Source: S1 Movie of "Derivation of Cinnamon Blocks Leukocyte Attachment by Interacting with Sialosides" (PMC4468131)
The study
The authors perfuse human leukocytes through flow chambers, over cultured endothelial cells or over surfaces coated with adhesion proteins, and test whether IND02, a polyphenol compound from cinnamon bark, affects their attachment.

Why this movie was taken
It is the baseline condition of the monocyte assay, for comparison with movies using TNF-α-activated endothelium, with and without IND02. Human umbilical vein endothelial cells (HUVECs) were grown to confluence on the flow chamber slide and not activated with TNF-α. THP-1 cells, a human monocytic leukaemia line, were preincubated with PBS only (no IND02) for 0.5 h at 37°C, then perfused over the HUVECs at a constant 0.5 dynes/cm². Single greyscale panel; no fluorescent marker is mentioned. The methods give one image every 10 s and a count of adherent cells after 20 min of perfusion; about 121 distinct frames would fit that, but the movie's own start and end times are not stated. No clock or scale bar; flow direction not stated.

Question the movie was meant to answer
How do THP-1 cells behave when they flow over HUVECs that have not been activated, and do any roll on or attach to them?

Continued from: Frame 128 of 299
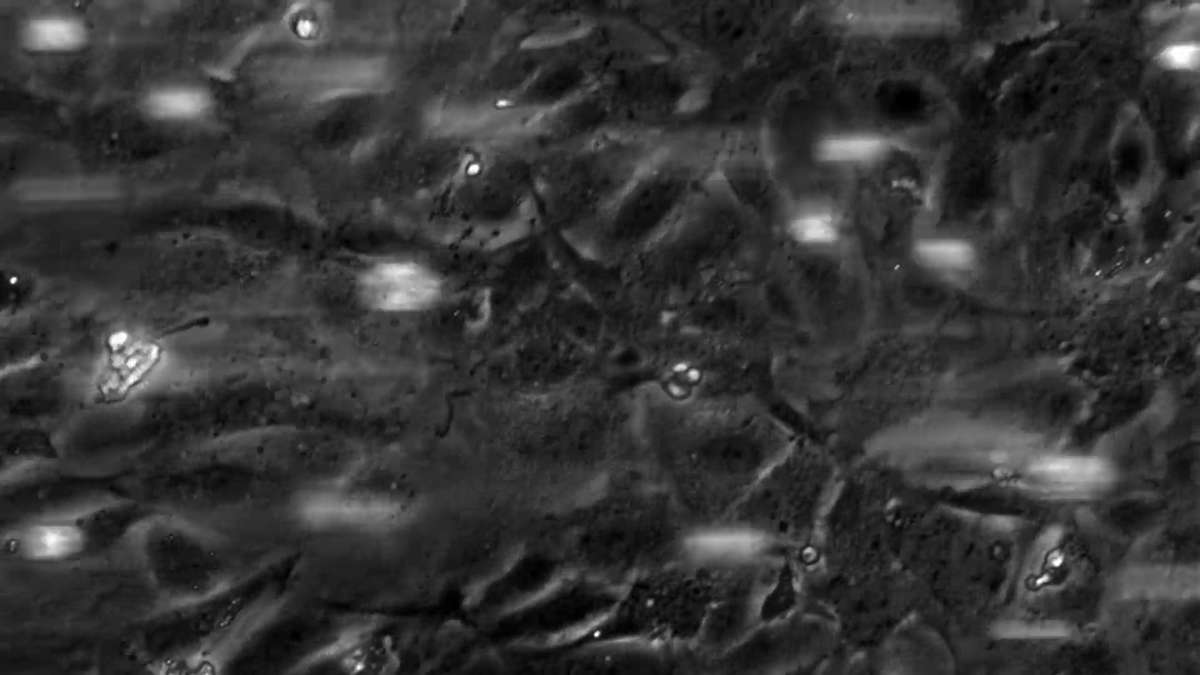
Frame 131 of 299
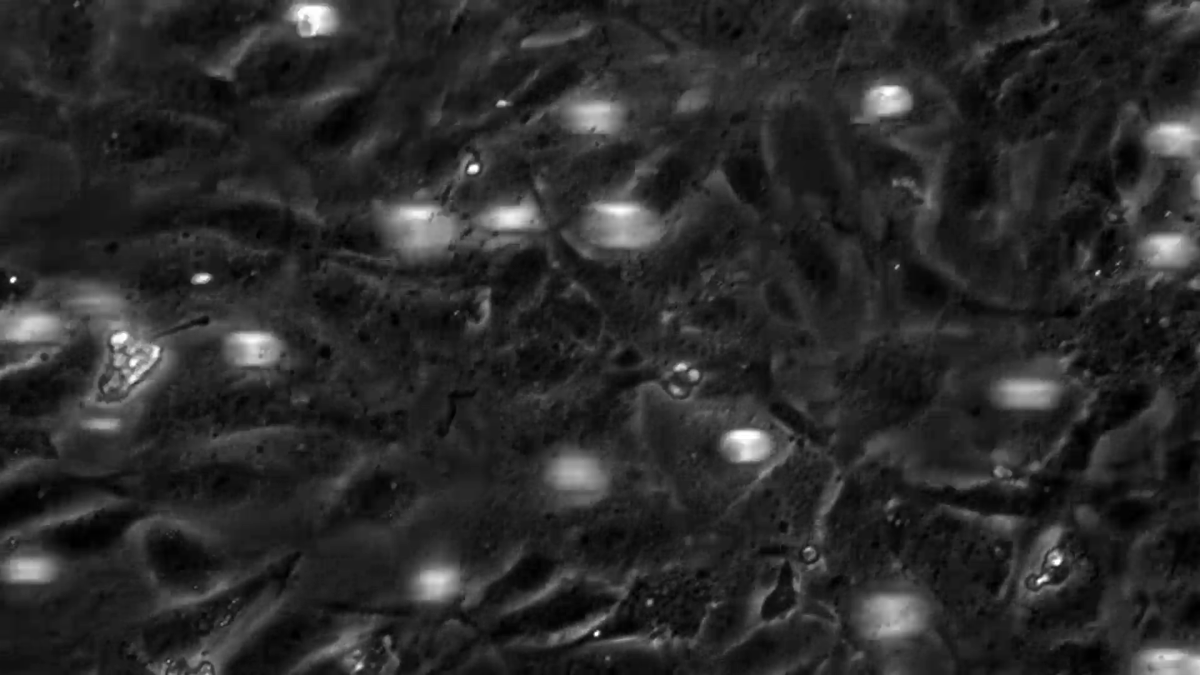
The resting HUVECs again let all the THP-1 cells go. After one repeated image about sixteen to nineteen new monocytes replace the earlier wave, all at least slightly smeared along the flow axis. The smears are now shorter, and the long, faint streaks of fast cells are almost gone. Even blurred cells, probably above the focal plane, are only modestly smeared, which suggests that flow itself slowed briefly rather than that endothelial bonds held the cells. A shorter exposure would look similar.

Near the field edge, a bright, smeared monocyte overlies a small ring-like body with a bright core. That body is not a new arrest: it sat beside the same endothelial border in the first image, before any monocyte arrived, and another monocyte passed over it in an earlier wave without changing it. It is smaller than the passing monocytes, so it is probably a rounded endothelial fragment, bleb or debris.

Three monocytes in line overlie the endothelial seam but are smeared, so they are moving. The seam shows no clear widening, though they partly mask it. The clump and central body remain attached.

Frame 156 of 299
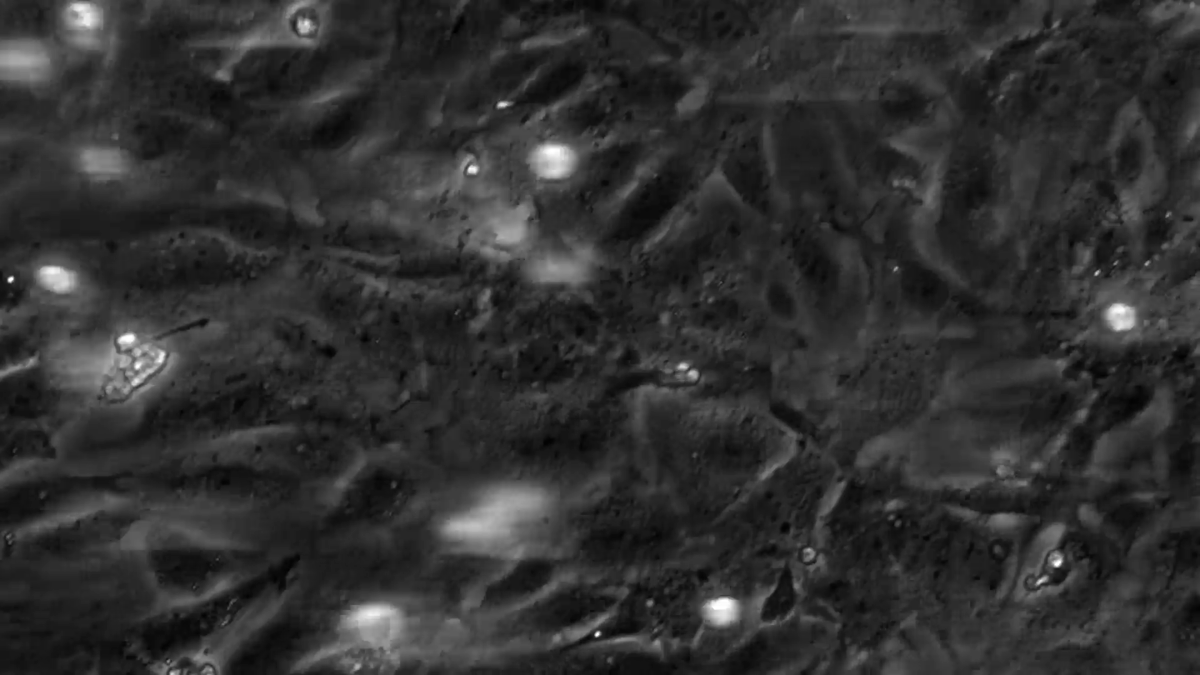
The resting HUVECs still capture no THP-1 cell. Delivery continues at roughly eight to twelve monocytes per view, and none keeps its place from one view to the next. The monocyte that overlay the ring-like body near the field edge is gone at once, leaving the body as it was before perfusion began. Its core ends somewhat dimmer, as do other anchored bodies, which fits a small focus change.

Long smears return, so the earlier slowing was brief. One monocyte lies against the clump in one view and is gone in the next, so even this rough surface does not hold it. A large blurred mass is probably an aggregate in transit, and the newest compact monocytes are untested.

The clearest change is in the central body. It is a cluster of bright granules with a rounded lobe bulging from one side, and over about the last 40 s that lobe sinks back until the cluster lies flat along the endothelial border. This looks like a membrane bleb retracting on a stressed or dying endothelial cell, although a soft body tilting under drag could look similar. The clump holds, and the endothelial seam shows no clear widening before passing cells mask it.

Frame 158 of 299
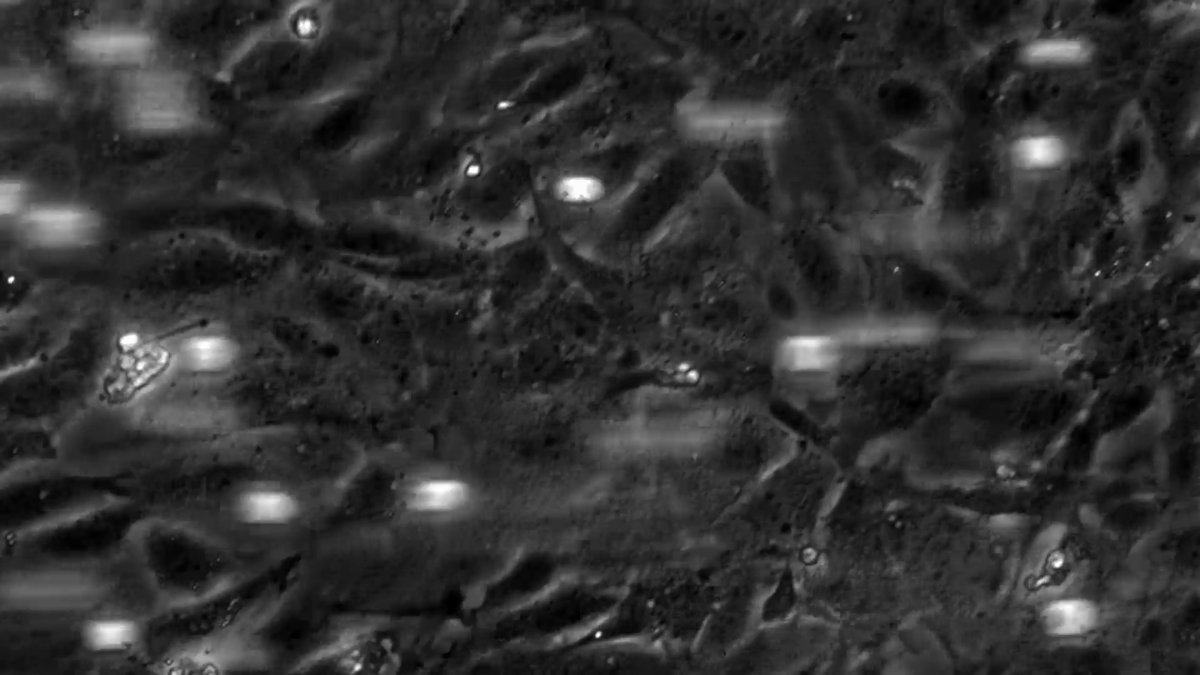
The resting HUVECs let the THP-1 cells go again. After one repeated image, a new wave of about seventeen, mostly smeared along the flow axis, has replaced the earlier cells. The small ring-like body near the field edge stays, as it has since before perfusion; it resists the drag that carries the monocytes off, but it did not come from them. Its core has brightened again, as has a small anchored body nearby, which favours a slight focus change over any change in the body.

The untested compact monocytes and the large blurred mass have gone, so none had arrested. One newcomer lies near an earlier cell's position, but it is smeared and offset sideways across the flow, so it is probably a different cell rather than one rolling.

The monocyte beside the clump is also moving. The central body stays flattened along its endothelial border, its side lobe not re-formed. The clump and the endothelial seam show no clear change.

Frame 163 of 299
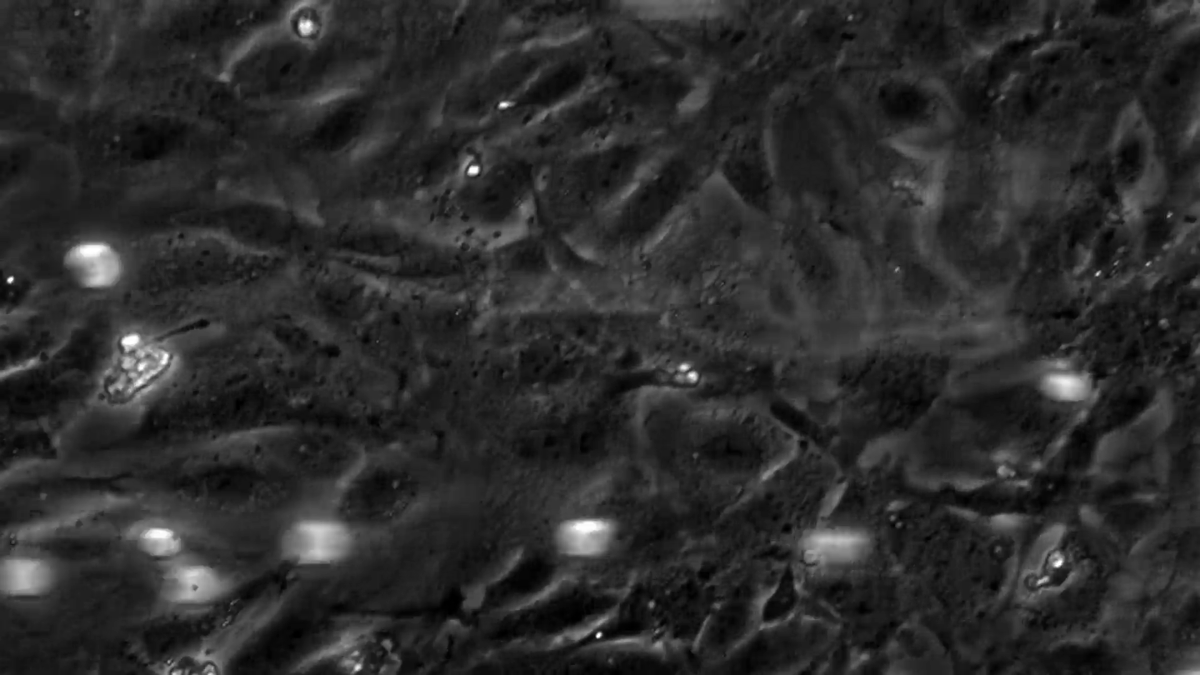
The resting HUVECs still add no captured THP-1 cell while monocyte delivery falls by about half. The wave of about seventeen, including the monocyte beside the clump, is replaced by a handful of cells and then by about eight others. Because arrested cells would have stayed behind as delivery dropped, this thinning argues against hidden accumulation. Only the bodies that were already anchored remain.

One nearly unsmeared monocyte midway was probably slow or briefly tethered, but it is gone by the next view. A similar round cell now lies near the clump and must persist to count as captured. On the side away from the clump, smeared cells occupy successive positions in the three distinct views, but the last is displaced sideways across the flow, so I favour different cells over one rolling.

With fewer cells overhead, the endothelial seam is plainly visible and no wider than before. The clump and central body hold.

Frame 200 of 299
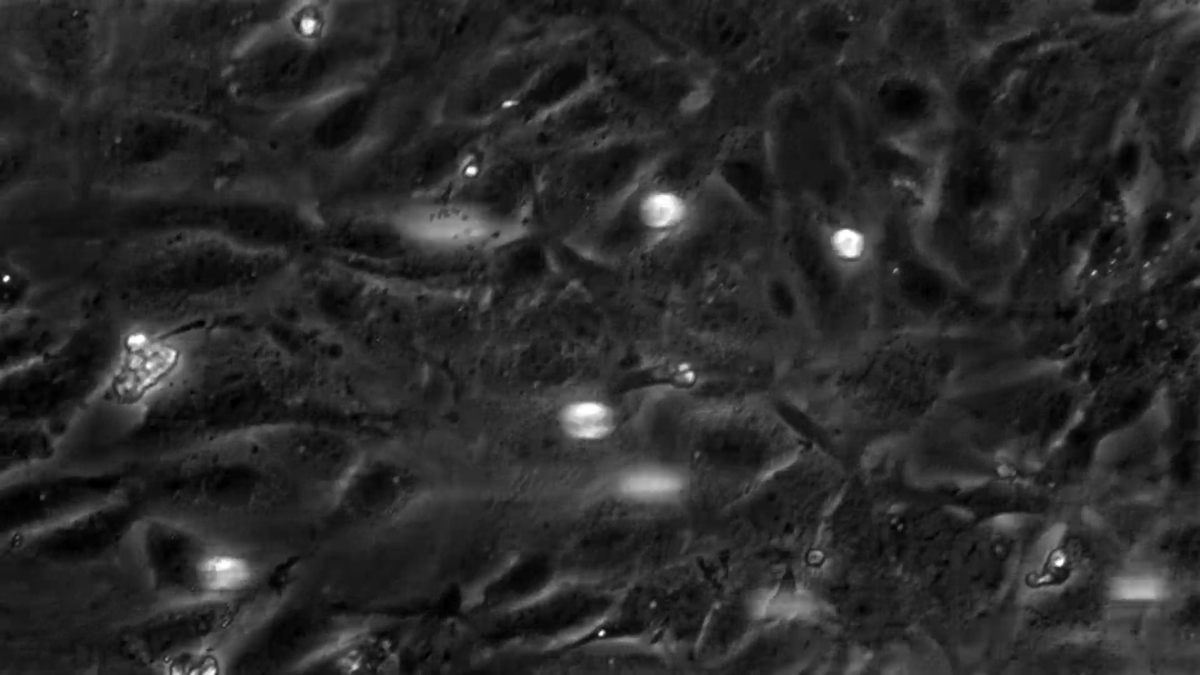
The resting HUVECs still hold no THP-1 cell through three further waves. The round monocyte beside the clump was gone by the next view, so it had not arrested. Delivery sank to a few cells, rose to about fifteen and fell again, leaving no newly attached monocyte behind. The ring-like body near the field edge, present since before perfusion, is unchanged.

Smearing varies between views: it is long partway through, then short in nearly every cell later. A change shared by so many monocytes suggests a fluctuation in flow rather than endothelial bonds, despite the nominally constant shear. Now two crisp, round monocytes lie over the upper endothelium while others are still smeared, so these two are probably slow or briefly tethered. They must persist to count as captured.

The clump shifts slightly along the flow axis but remains held. A small ring beside the endothelial seam also persists, too small to be a typical THP-1 cell. The seam has not widened and, if anything, its arm toward the vacated site has thinned; the layer stays confluent elsewhere.

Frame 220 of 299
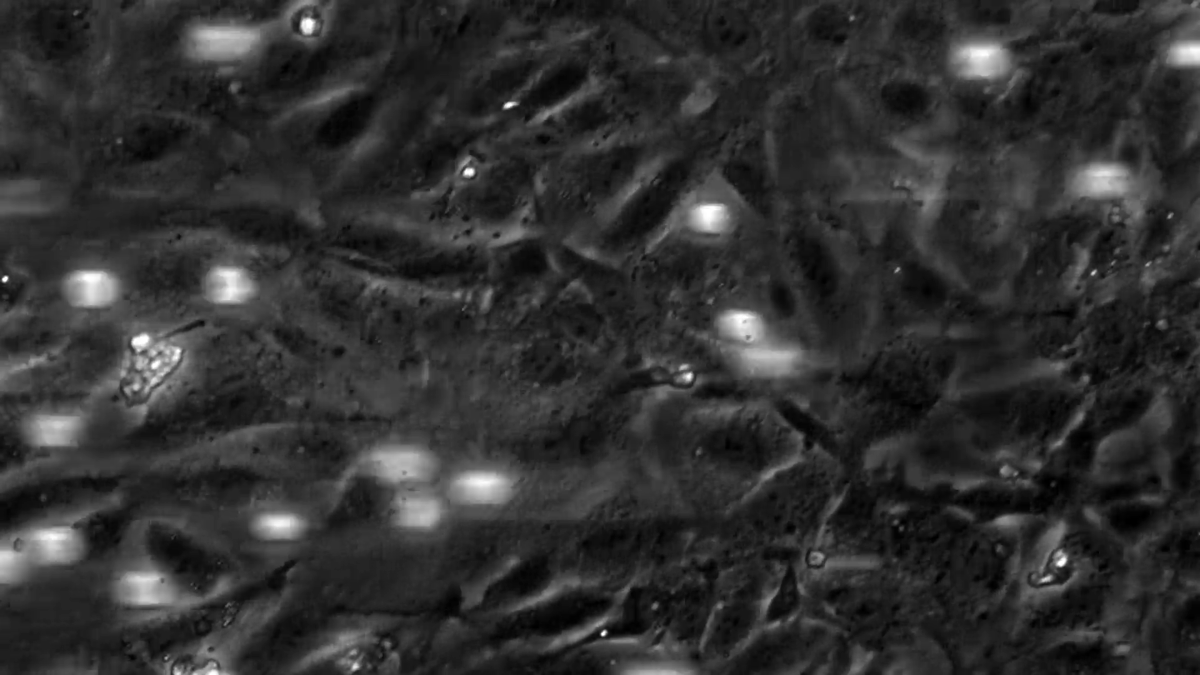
The resting HUVECs have released every passing THP-1 cell, and two near-empty views show this most directly so far. The two crisp monocytes over the upper endothelium were gone by the next distinct view, so neither had arrested. Delivery then fell to a single cell at the field edge, recovered to a wave of about a dozen compact, little-smeared monocytes, and dropped to two before the present wave of about eighteen. Those compact cells were the best candidates for slow contact with the monolayer, yet none stayed behind, so any bonds were too brief for arrest, as expected with scarce E-selectin and VCAM-1.

The near-empty views also leave only the old anchored bodies on the endothelium. The ring-like one near the field edge is clearly smaller than the crisp monocytes, which fits a rounded endothelial fragment or bleb that was there before the flow.

The clump has moved slightly along the flow axis, base included, so its contact is probably slipping or deforming as well as pivoting. The endothelial seam shows no clear widening.

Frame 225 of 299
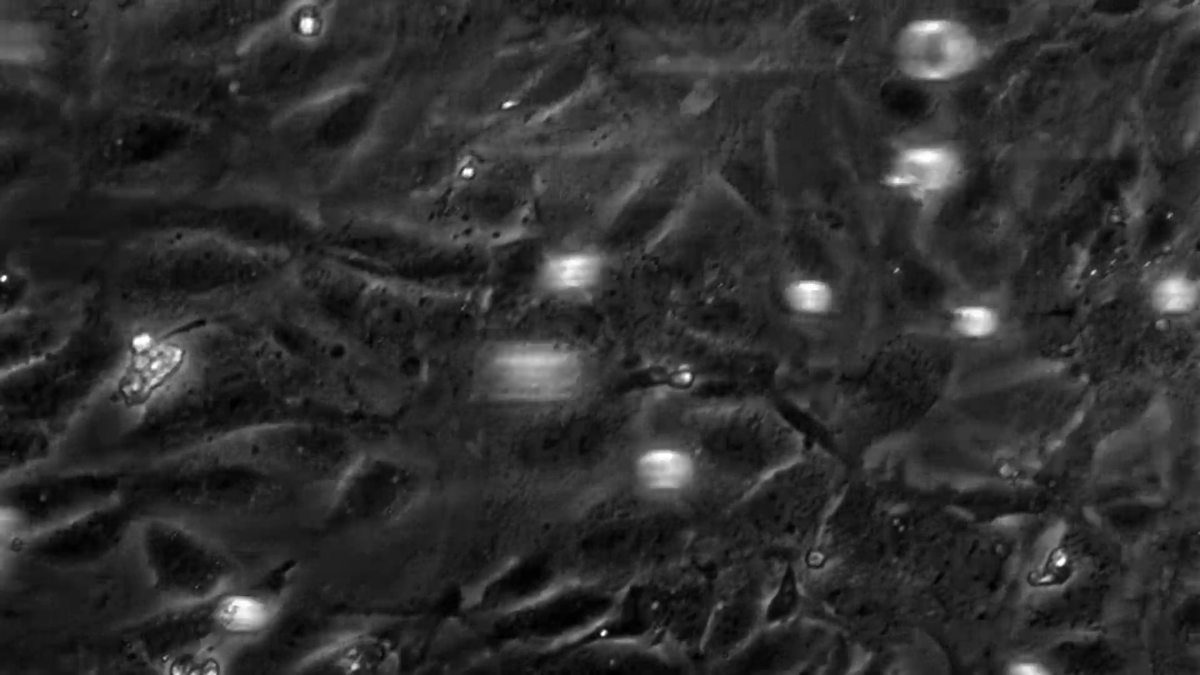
The resting HUVECs again release every passing THP-1 cell. After one repeated image, the wave of about eighteen is replaced by a smaller group of monocytes, including a close pair over the central endothelium, and by the next view these have given way to a similar number elsewhere.

Two newcomers lie near earlier positions, so rolling needs checking. One is displaced mainly across the flow. The other is two to three cell widths along the flow axis from the lower member of the pair, but toward the side from which the clump entered. The clump and the lost body both travelled the opposite way, so this would be movement upstream; it is also visibly smeared. I favour different cells skimming the monolayer.

A large diffuse ring is probably a monocyte or aggregate above the focal plane, and a nearby irregular mass could be a small aggregate; neither shows endothelial attachment yet. Several monocytes passed close to the ring-like body near the field edge without joining it. That body, the clump, the central body and the endothelial seam are unchanged.

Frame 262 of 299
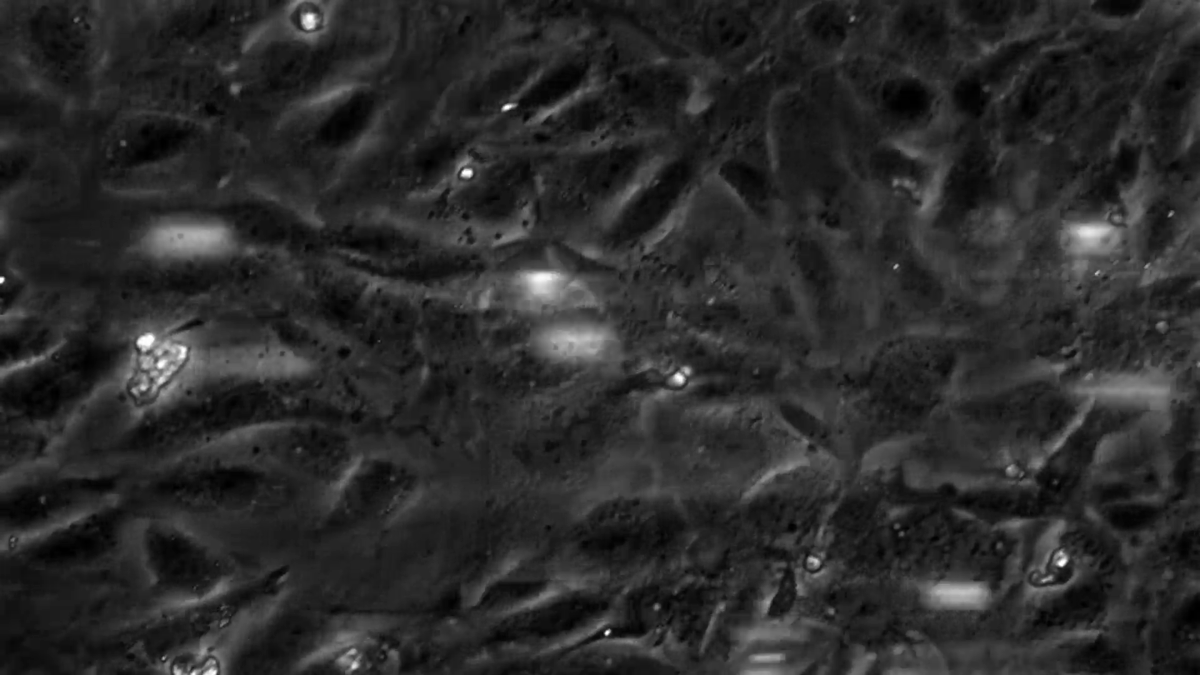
The resting HUVECs still give the THP-1 cells no lasting grip. The large ring and irregular mass vanish as the field almost empties, so neither had attached. Delivery then recovers to about a dozen monocytes and falls again, with no new cell remaining; one that overlaps the clump soon leaves.

The strongest test of rolling comes partway through, below the clump, where three successive views show a monocyte in the same lane within about one and a half cell widths. The first step is along the flow, but the next goes slightly back, each cell is smeared, and the lane is empty there in the following view. Different cells passing in turn are more likely than one rolling cell. Another monocyte has a compact core on a faint streak, suggesting a subsecond tether, and is gone by the next view. The current cells are mostly long smears, so they are moving freely.

The endothelial seam has shortened, and its arm toward the vacated site has all but closed, so HUVEC edges are probably spreading over it. A cleft on the side away from the clump stays dark, so this is local reshaping rather than a general change of focus. The small ring-like body and the clump remain held.

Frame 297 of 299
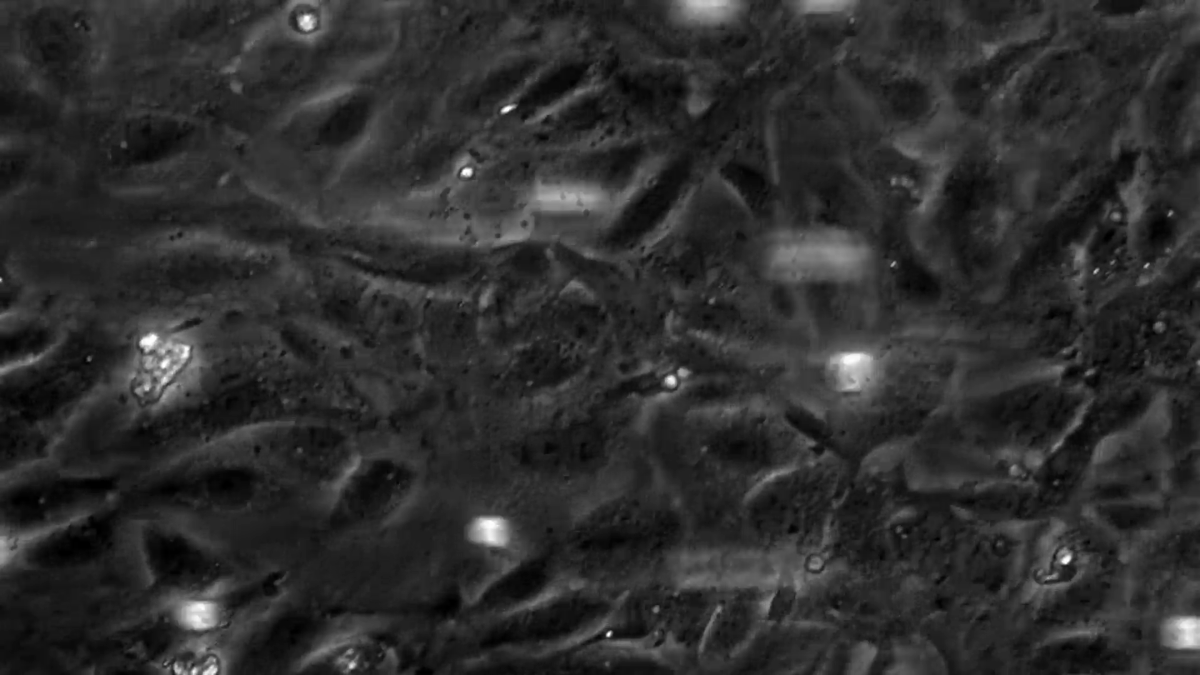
The resting HUVECs reach the end of the run without capturing a THP-1 cell. Delivery dips, rises to about fourteen monocytes, leaves the central endothelium empty of them, then brings about nine more, none held from earlier. One monocyte beside the ring-like body and another over the central body both move on. Several little-smeared cells also leave. Three pairs of successive views place a monocyte about one to four cell widths farther along the same lane, as rolling might, but none continues at that pace in the next view.

Across the movie, resting endothelium therefore supports no arrest and no convincing sustained rolling, consistent with few available E-selectin and VCAM-1 partners, though neither was measured here. The ring-like body near the field edge does not count, since it was there before the monocytes.

The central body creeps toward the clump's side, against the direction in which the clump has travelled, and the HUVEC beneath shifts the same way. Endothelial movement therefore probably carries it, not fluid drag. The clump barely moves. Some endothelial clefts on the side away from the clump look darker again, so their edges may still be reshaping, though focus could contribute.

